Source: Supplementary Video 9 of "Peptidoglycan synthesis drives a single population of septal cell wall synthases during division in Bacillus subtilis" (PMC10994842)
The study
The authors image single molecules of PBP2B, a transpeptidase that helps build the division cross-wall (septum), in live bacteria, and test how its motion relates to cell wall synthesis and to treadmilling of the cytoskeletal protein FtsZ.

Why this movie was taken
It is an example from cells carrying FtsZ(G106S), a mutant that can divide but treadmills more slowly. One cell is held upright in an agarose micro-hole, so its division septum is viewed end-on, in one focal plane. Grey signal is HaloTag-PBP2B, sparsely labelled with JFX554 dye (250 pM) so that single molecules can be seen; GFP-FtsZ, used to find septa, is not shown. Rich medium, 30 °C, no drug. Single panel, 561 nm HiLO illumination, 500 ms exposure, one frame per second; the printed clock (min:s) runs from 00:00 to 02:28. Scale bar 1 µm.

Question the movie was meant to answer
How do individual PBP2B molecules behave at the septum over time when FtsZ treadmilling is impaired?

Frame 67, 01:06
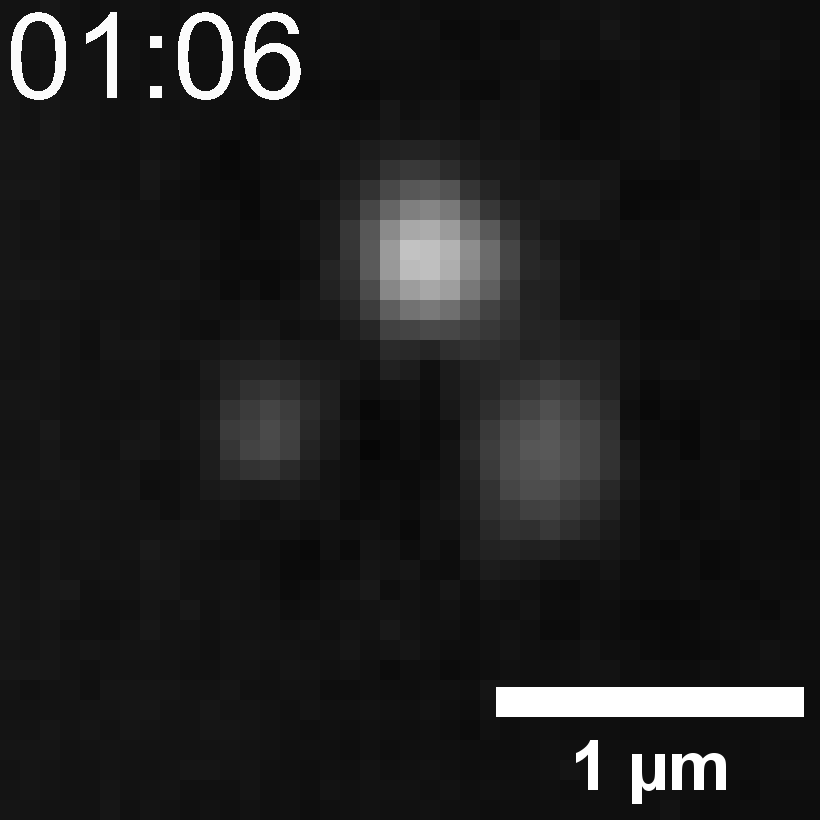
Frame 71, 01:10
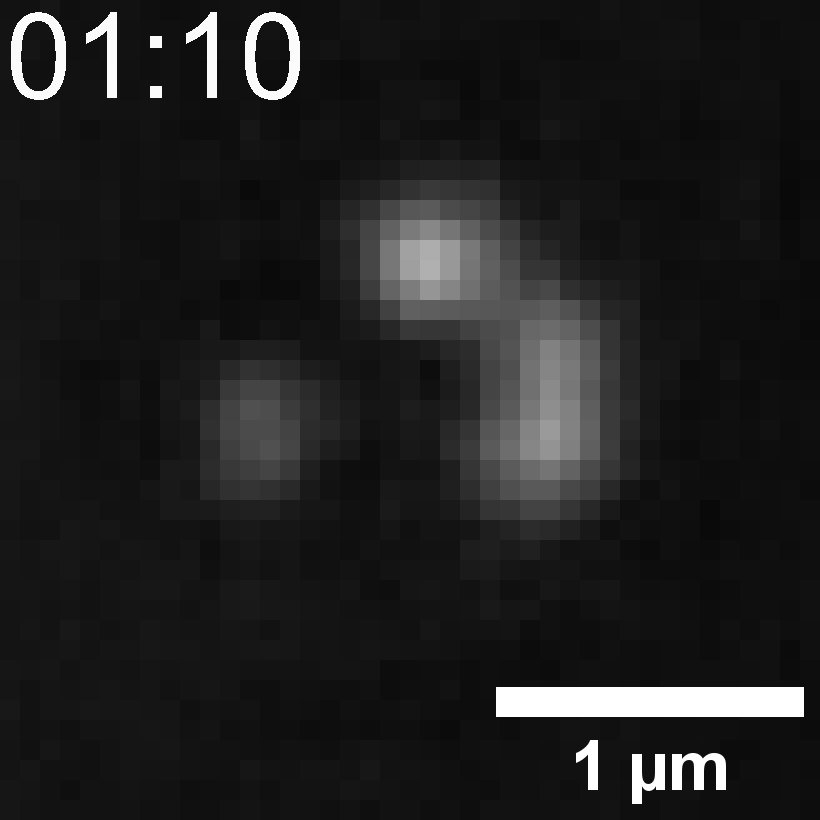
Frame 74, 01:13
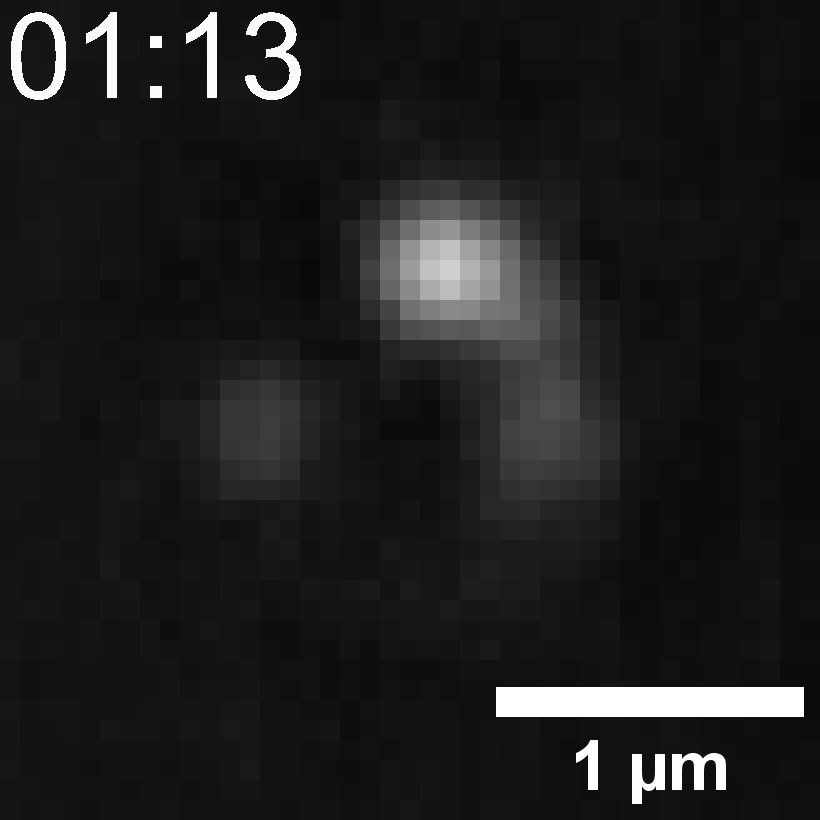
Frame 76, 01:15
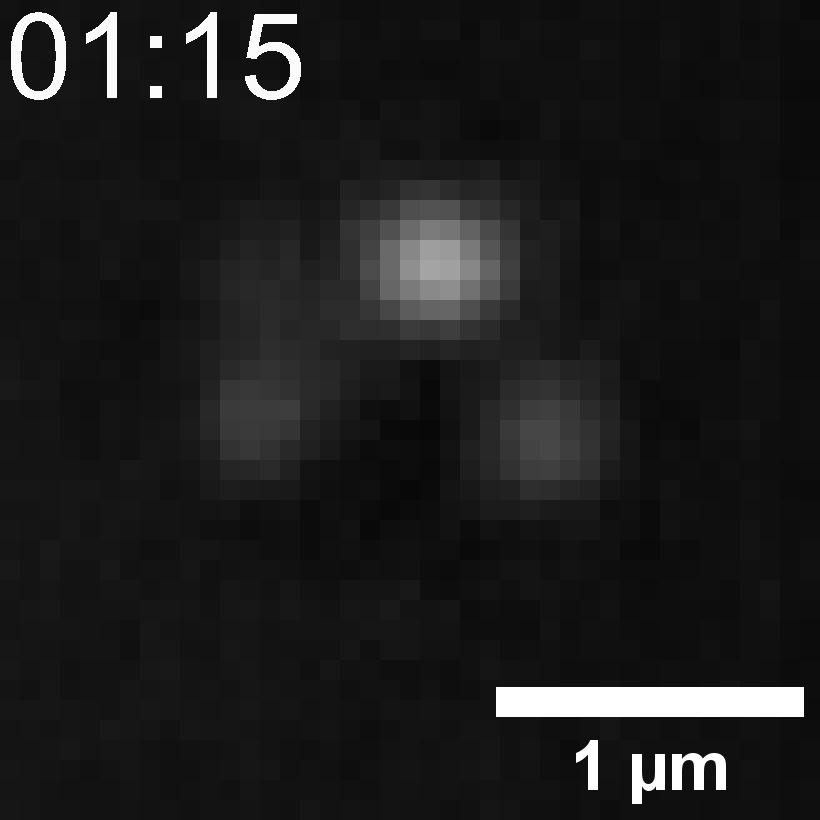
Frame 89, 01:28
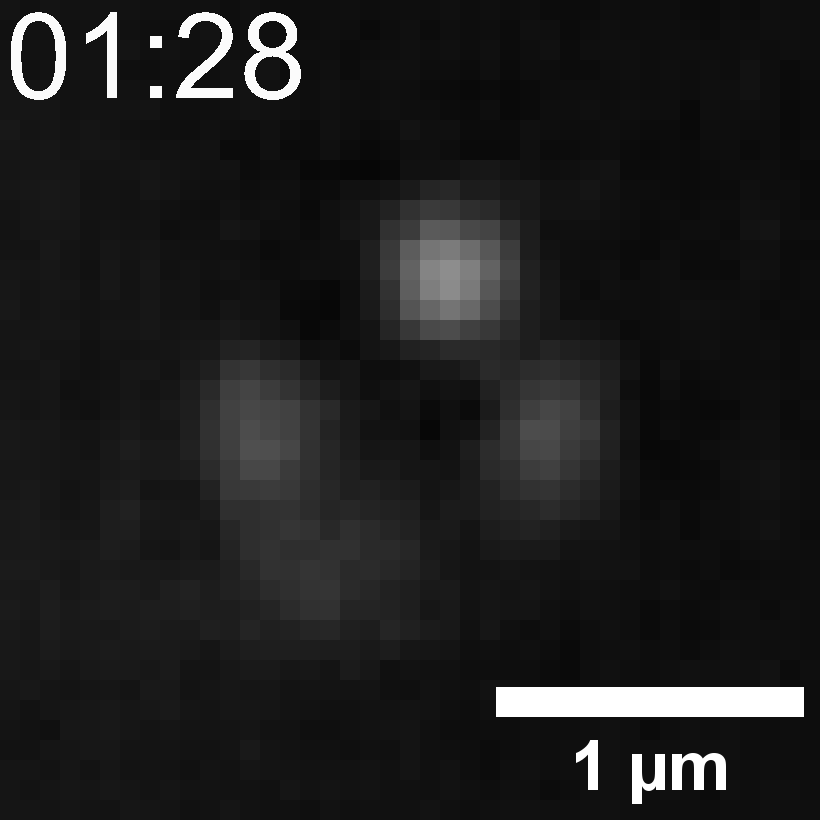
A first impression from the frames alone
One loosely held PBP2B may lap the septum and then shuttle back across it, staying at the ring for tens of seconds. Seen: extra signal appears in sequence around the ring. It forms a band beside the formerly banded site (01:10-01:11), then a shoulder on the brightest site (01:13), then haze between the brightest and third sites (01:15-01:16). The formerly banded site then brightens (01:20), diffuse signal lies in the wide gap (01:24), and it reaches the third site (01:28). The formerly banded site brightens while the third dims (01:33), and the third brightens while the formerly banded site dims (01:37). Usually only one place at a time carries the excess. Inference: the notes treat these as separate episodes, but one molecule could explain the whole itinerary, including close to a full lap in about 10 s followed by reversals. Established: a freely diffusing membrane protein should also wander along the cell axis and leave the focal plane. Staying at the ring for over 30 s would therefore suggest a third state, laterally mobile but retained by the division ring, distinct from free diffusion and from processive synthesis. The leg from the third site to the formerly banded site (01:16-01:20) is the weakest, since only faint haze is visible there.

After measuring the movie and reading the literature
Wandering PBP2B: probably several molecules, not one
In one bacterial cell, extra light really does wander around the division ring, but it splits into three runs that are better explained by two or more slowly diffusing PBP2B molecules, a behaviour the source paper already describes, than by one molecule held at the ring for over 30 seconds.

What fails first: the proposal needs one unbroken path, one dye's worth of light, and residence at the ring in depth. The path breaks at 2 of 2 joins, the early light exceeds one dye, and depth cannot be tested in this single-plane movie.

What is seen, in one septum: with three slow molecules subtracted, extra light moves around the ring between 01:06 and 01:43, well above noise. It passes through the wide gap, where no fixed spot could merely blink. The reader's order of places is right. But the light falls into three runs: from the formerly banded site past the brightest to the third site (to 01:18); from the formerly banded site into the gap and back (01:19-01:35); and around the third site until 01:43. Joining them takes about 1.4 µm in a second, where ordinary steps are about 0.1 µm. At the second join two places are lit together (frames 96-97): the formerly banded site is still bright while the third-site region is 2.8 then 4.1 SD above its quiet level. At the first join this test does not succeed: the third site's excess (1.3 SD) is within its flicker. A faint patch outside the ring at frames 81-83, alongside the second run, still points to another molecule. The band at 01:08-01:12 holds up to two or three dyes of excess light. No run makes a full lap.

Against my reading: light is about conserved during the second handover, as one molecule would give; a very fast sweep could escape my injection control; and two-spot fits win in nearly every frame, so they prove little. I put several molecules at about 75% and one traveller at about 12%.

What is inferred: no special retained state is needed. The paper describes a third, fast-moving population that is very slow subdiffusion, about 0.0065 µm2/s. At that rate a run of 10-17 s would usually stay in focus. The same motion occurs on side walls away from septa, and a long-lived diffusive track covers most of a circumference in Extended Data Fig. 4c. Fig. 3b evidently plots this very movie, with the fast diagonals visible though not annotated. A similar wandering run is clear in 1 of 5 other movies opened.

Untested: molecule identity, association with FtsZ, and any effect of G106S. One loose end, a one-dye fall at the brightest complex as the first run passes, may be coincidence.

Verdict: real light, probably wrong linkage, behaviour already in the source paper.

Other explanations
1. One molecule makes the whole itinerary: about 12%. For: excess usually in one place and conserved at 95-98; a fast sweep could be missed. Against: 2 of 2 joins need about 1.4 µm jumps, two places lit at 96-97, off-ring patch, excess light early.
2. Ring-retained third state distinct from ordinary diffusion: about 5%, untested. For: runs B and C stay at 7-9 px radius. Against: same motion on side wall, no single run over about 17 s, off-ring patch.
3. Exchange with the bright complex at frames 75-78 (could accompany any reading): about 10-20%. For: a one-dye fall coincides with the residual emerging beside B. Against: B steps by over 600 units about six times in frames 49-149, and its rise at 104 occurs with the wanderer on the far side.
4. Blinking of fixed spots plus unrelated passers-by explains more of the pattern: about 8%. For: T amplitude flickers by SD 9. Against: moving light in the wide gap (84-91) has no fixed spot under it.
5. Imaging artefact: under 3%. No repeated adjacent frames, one saturated pixel, in frame 1.

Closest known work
Nearest: PMC10994842 (source, opened): same protein, same state, evidently this movie plotted, long-lived near-circumference diffusive tracks. Left as new: only the breakdown of these runs and the unproven one-dye fall at B.
PMC9525312 (passages opened): E. coli septal FtsN; fast recovery ascribed to diffusion in and out; cites D 0.038 µm2/s for B. subtilis PBP2b outside the septum, about six times faster than the source's value. Different protein and species.
PMC10994846 (passages opened): S. aureus FtsW/DivIB directional motion with treadmilling impaired; no wandering septal state in the passages read.
PMC7840769 and PMC7089770 (search openings only): Brownian-ratchet model of synthases on FtsZ; E. coli PBP2 tracking.

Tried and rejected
First ring fit included the scale bar; redone. Free three-Gaussian fits let slow spots chase the wanderer, so smoothed tracks and fixed T and F amplitudes were used; dye counts are approximate. Two-spot dBIC dropped as evidence because it favours two spots nearly everywhere. The frame 80 two-spot claim was withdrawn after the flicker test; the off-T shape test was uninformative because its null caught B. Injected fast smear was not reliably detectable. Coarse-angle MSD is order-of-magnitude. Exchange at B not accepted: B steps often.

